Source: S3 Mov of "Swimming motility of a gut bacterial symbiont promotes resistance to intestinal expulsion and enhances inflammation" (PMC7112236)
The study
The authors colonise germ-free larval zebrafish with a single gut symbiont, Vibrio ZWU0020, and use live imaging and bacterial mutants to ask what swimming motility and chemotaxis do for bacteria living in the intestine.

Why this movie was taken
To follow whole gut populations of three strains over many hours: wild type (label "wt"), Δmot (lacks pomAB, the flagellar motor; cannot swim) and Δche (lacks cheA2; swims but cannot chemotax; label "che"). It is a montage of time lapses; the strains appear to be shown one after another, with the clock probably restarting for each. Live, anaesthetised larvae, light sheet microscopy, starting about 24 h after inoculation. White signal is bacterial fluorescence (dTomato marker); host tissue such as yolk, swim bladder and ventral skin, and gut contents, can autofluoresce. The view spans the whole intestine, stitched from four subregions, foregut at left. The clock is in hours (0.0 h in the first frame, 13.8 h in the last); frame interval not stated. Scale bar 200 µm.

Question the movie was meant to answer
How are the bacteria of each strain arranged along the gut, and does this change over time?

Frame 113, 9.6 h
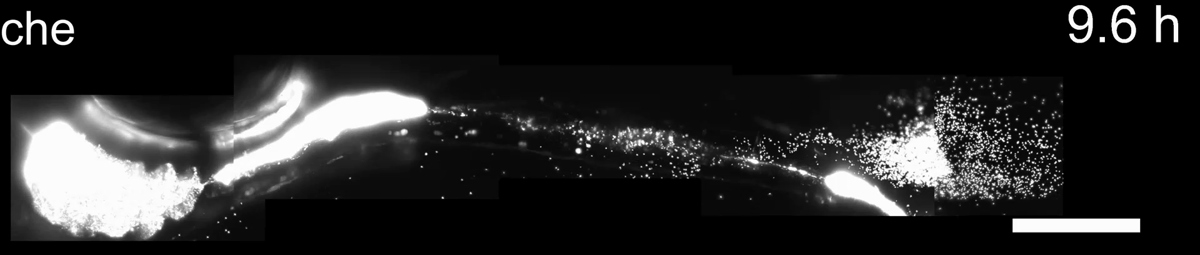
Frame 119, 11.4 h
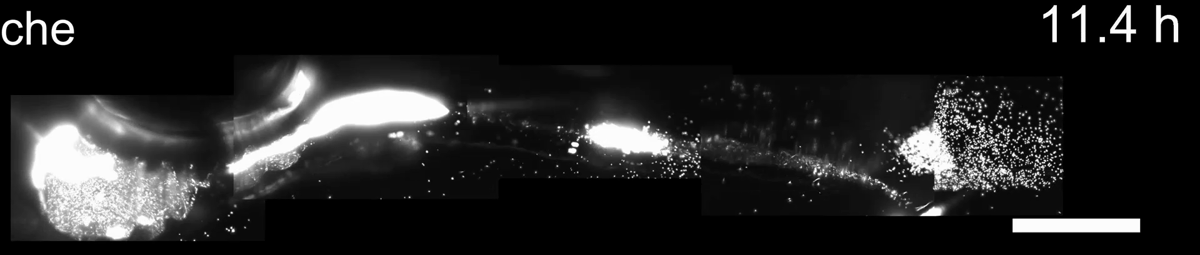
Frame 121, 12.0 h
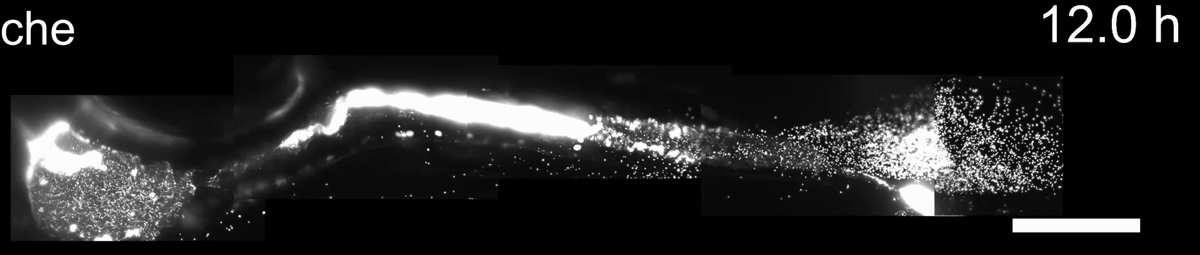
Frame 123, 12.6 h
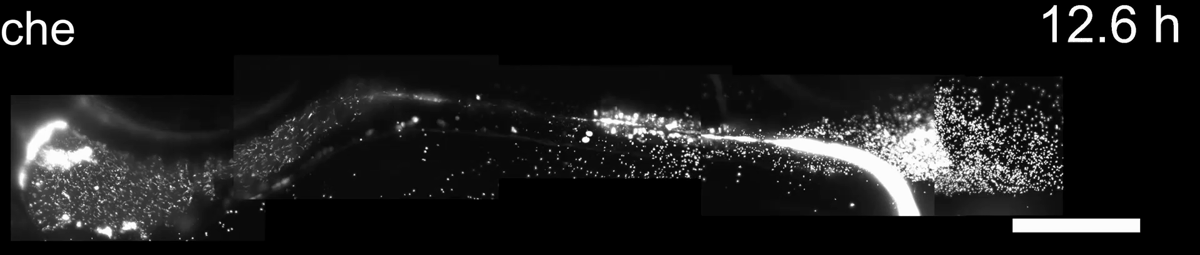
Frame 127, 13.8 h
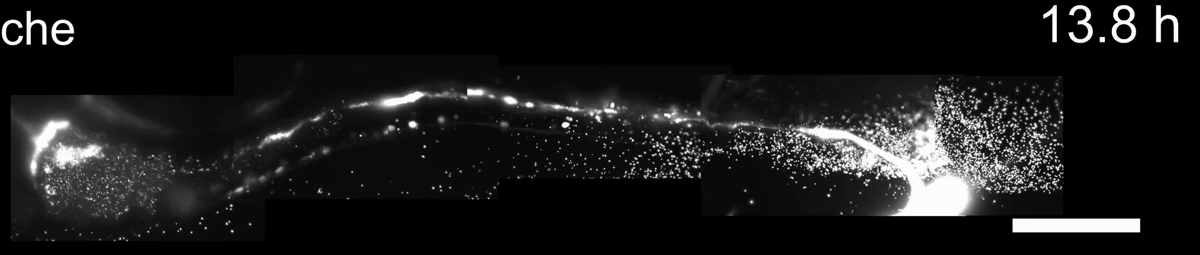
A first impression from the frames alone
Late Δche cells appear as elongated streaks rather than the round specks seen earlier. Seen in frames: in the bulb close-ups, specks at 0.0–3.9 h are mostly round points. By 12.0–13.8 h many are short lines or curved streaks in varied directions, several times longer than wide. Inference: either the cells have changed (filaments, chains), or they are swimming and leave tracks across the planes of a projected stack. A change in motility or cell form within one larva, after a bulb bloom, would be notable because Δche is treated as a fixed swimming phenotype. Lower crowding could also make the same shapes easier to see.

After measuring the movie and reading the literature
Streaky late gut bacteria are probably ordinary swimmers
Late in the movie many chemotaxis-mutant bacteria in one fish's foregut look like short streaks, but the first frames are about as streaky, and the likeliest cause is ordinary swimming (the paper itself says swimming cells look like comet-like streaks) rather than a change in the bacteria, although no test here could identify the late streaks directly.

The reader saw round specks early and streaks late among the dispersed Δche cells of the foregut. The late streaks are there: 322 of 881 specks are clearly elongated in frames 119-122, against 0.05 of 198 skin specks, 0.09 of 336 Δmot bulb specks and at most 0.03 for simulated round spots. Random crowding at this density gives 0.02-0.04.

The contrast in time is the weak part. The first two Δche frames are just as streaky, 90 of 266. The share falls to 213 of 1,226 in frames 86-94, cannot be read in the bloom, peaks at frames 119-122 and falls to 45 of 327 at frames 125-126. All early against all late frames is 0.21 against 0.28, p=0.12, and there is no difference once background is equalised. A second measure shows none. Some comparisons with the mid-early frames alone do reach p=0.01-0.04, so a fluctuation is possible. What clearly changed is visibility: more and brighter specks on a background that nearly halves.

Cause is inferred. No single-plane images exist of this fish late on, so swimming cannot be shown for the streaks themselves. What can be shown is that swimming suffices. In real-time movies with static signal removed, moving signal becomes more elongated when five frames are combined: 102 of 710 to 230 of 921 in S1 Δche, and likewise in S6 and S7. The S3 frames are projections of planes 1 µm apart, so trails of this kind are expected.

Several results go against a simple story. In single planes moving specks are less elongated than static ones (S1 Δche, 11 of 66 against 332 of 832), so exposure blur alone is not the reason. S2 single planes are as elongated as their projection, leaving room for cell or clump shape. Residual Δmot signal also rose on projection, 15 of 87 to 48 of 214. S6 is not a clean motility control, because its clock starts 3 h after induction.

The paper already describes the streaks: Fig 2C says swimming cells 'appear as comet-like streaks', marks Δche cells, and reports a motile subset in the foregut. Fig 5D labels similar specks 'motile cells'. It does not follow their shape over time.

Filaments (about 10%) and a brief rise in swimming (about 20%) are not excluded. The plain reading is that known swimming streaks, present from the start, became easier to see.

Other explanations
(a) Visibility only: falling background reveals streaks already there. Part of the best explanation; for: equalising background removes the early/late difference. About 55% as the sole reason for the apparent trend.
(b) A real transient rise in swimming fraction or speed at 11.4-12.3 h. For: frames 119-122, 322 of 881, against 213 of 1,226 in frames 86-94. Against: frames 81-82, 90 of 266; falls to 45 of 327 by 13.2-13.5 h; four frames, one fish. About 20%.
(c) Filaments, chains or longer cells. Against: as elongated at 0 h and waning within about 1.5 h. For: S2 single planes and static S1 specks are elongated, so cell or clump shape may contribute. Not excluded; about 10%.
(d) Chance alignment of crowded specks: 0.02-0.04 at matched density, no correlation of elongation with density (rho 0.00, 39 frames); rejected as main cause.
(e) Host motion or flow smear: late orientations not aligned (0.01-0.23), skin specks round; about 3%.
(f) Mucus strands or fold edges for the few longest lines at 121-124: untested.

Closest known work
Nearest: PMC7112236 (source, opened): same strain, microscope and streaks, explained there as swimming. Left as new: only that the elongated share fluctuates with time in one Δche fish.
PMC4961409 (opened, passages): wild-type Vibrio in the larval gut as planktonic, highly motile single cells with the same 30 ms / 1 µm imaging; no Δche, no shape over time in the passages read.
PMC13229379 (opened, passages): food effects on behaviour of gut bacteria including Vibrio ZWU0020; no streak measure in the passages read.
PMC8514234, PMC10519598 (search abstracts only): gut aggregates; antibiotic-driven filamentation.

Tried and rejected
Blob aspect ratio and flood fill: merge neighbours, no clear trend. Run length (15, 22): no early/late difference. Isolated specks only: 0.23 (81-85), 0.09 (86-94), 0.30 (119-122), 0.14 (123-127), 20-51 specks per frame (35). S1 projection without static removal: does not separate Δche from Δmot (25). Moving versus static specks in single planes: against exposure blur (40). S6 as a before/after motility control: withdrawn, motility onset not measured (39, 41). Δmot in S1 gives 0-2 moving specks, so it cannot serve as a matched moving control (40). Checks (partly) and 38 failed to finish.

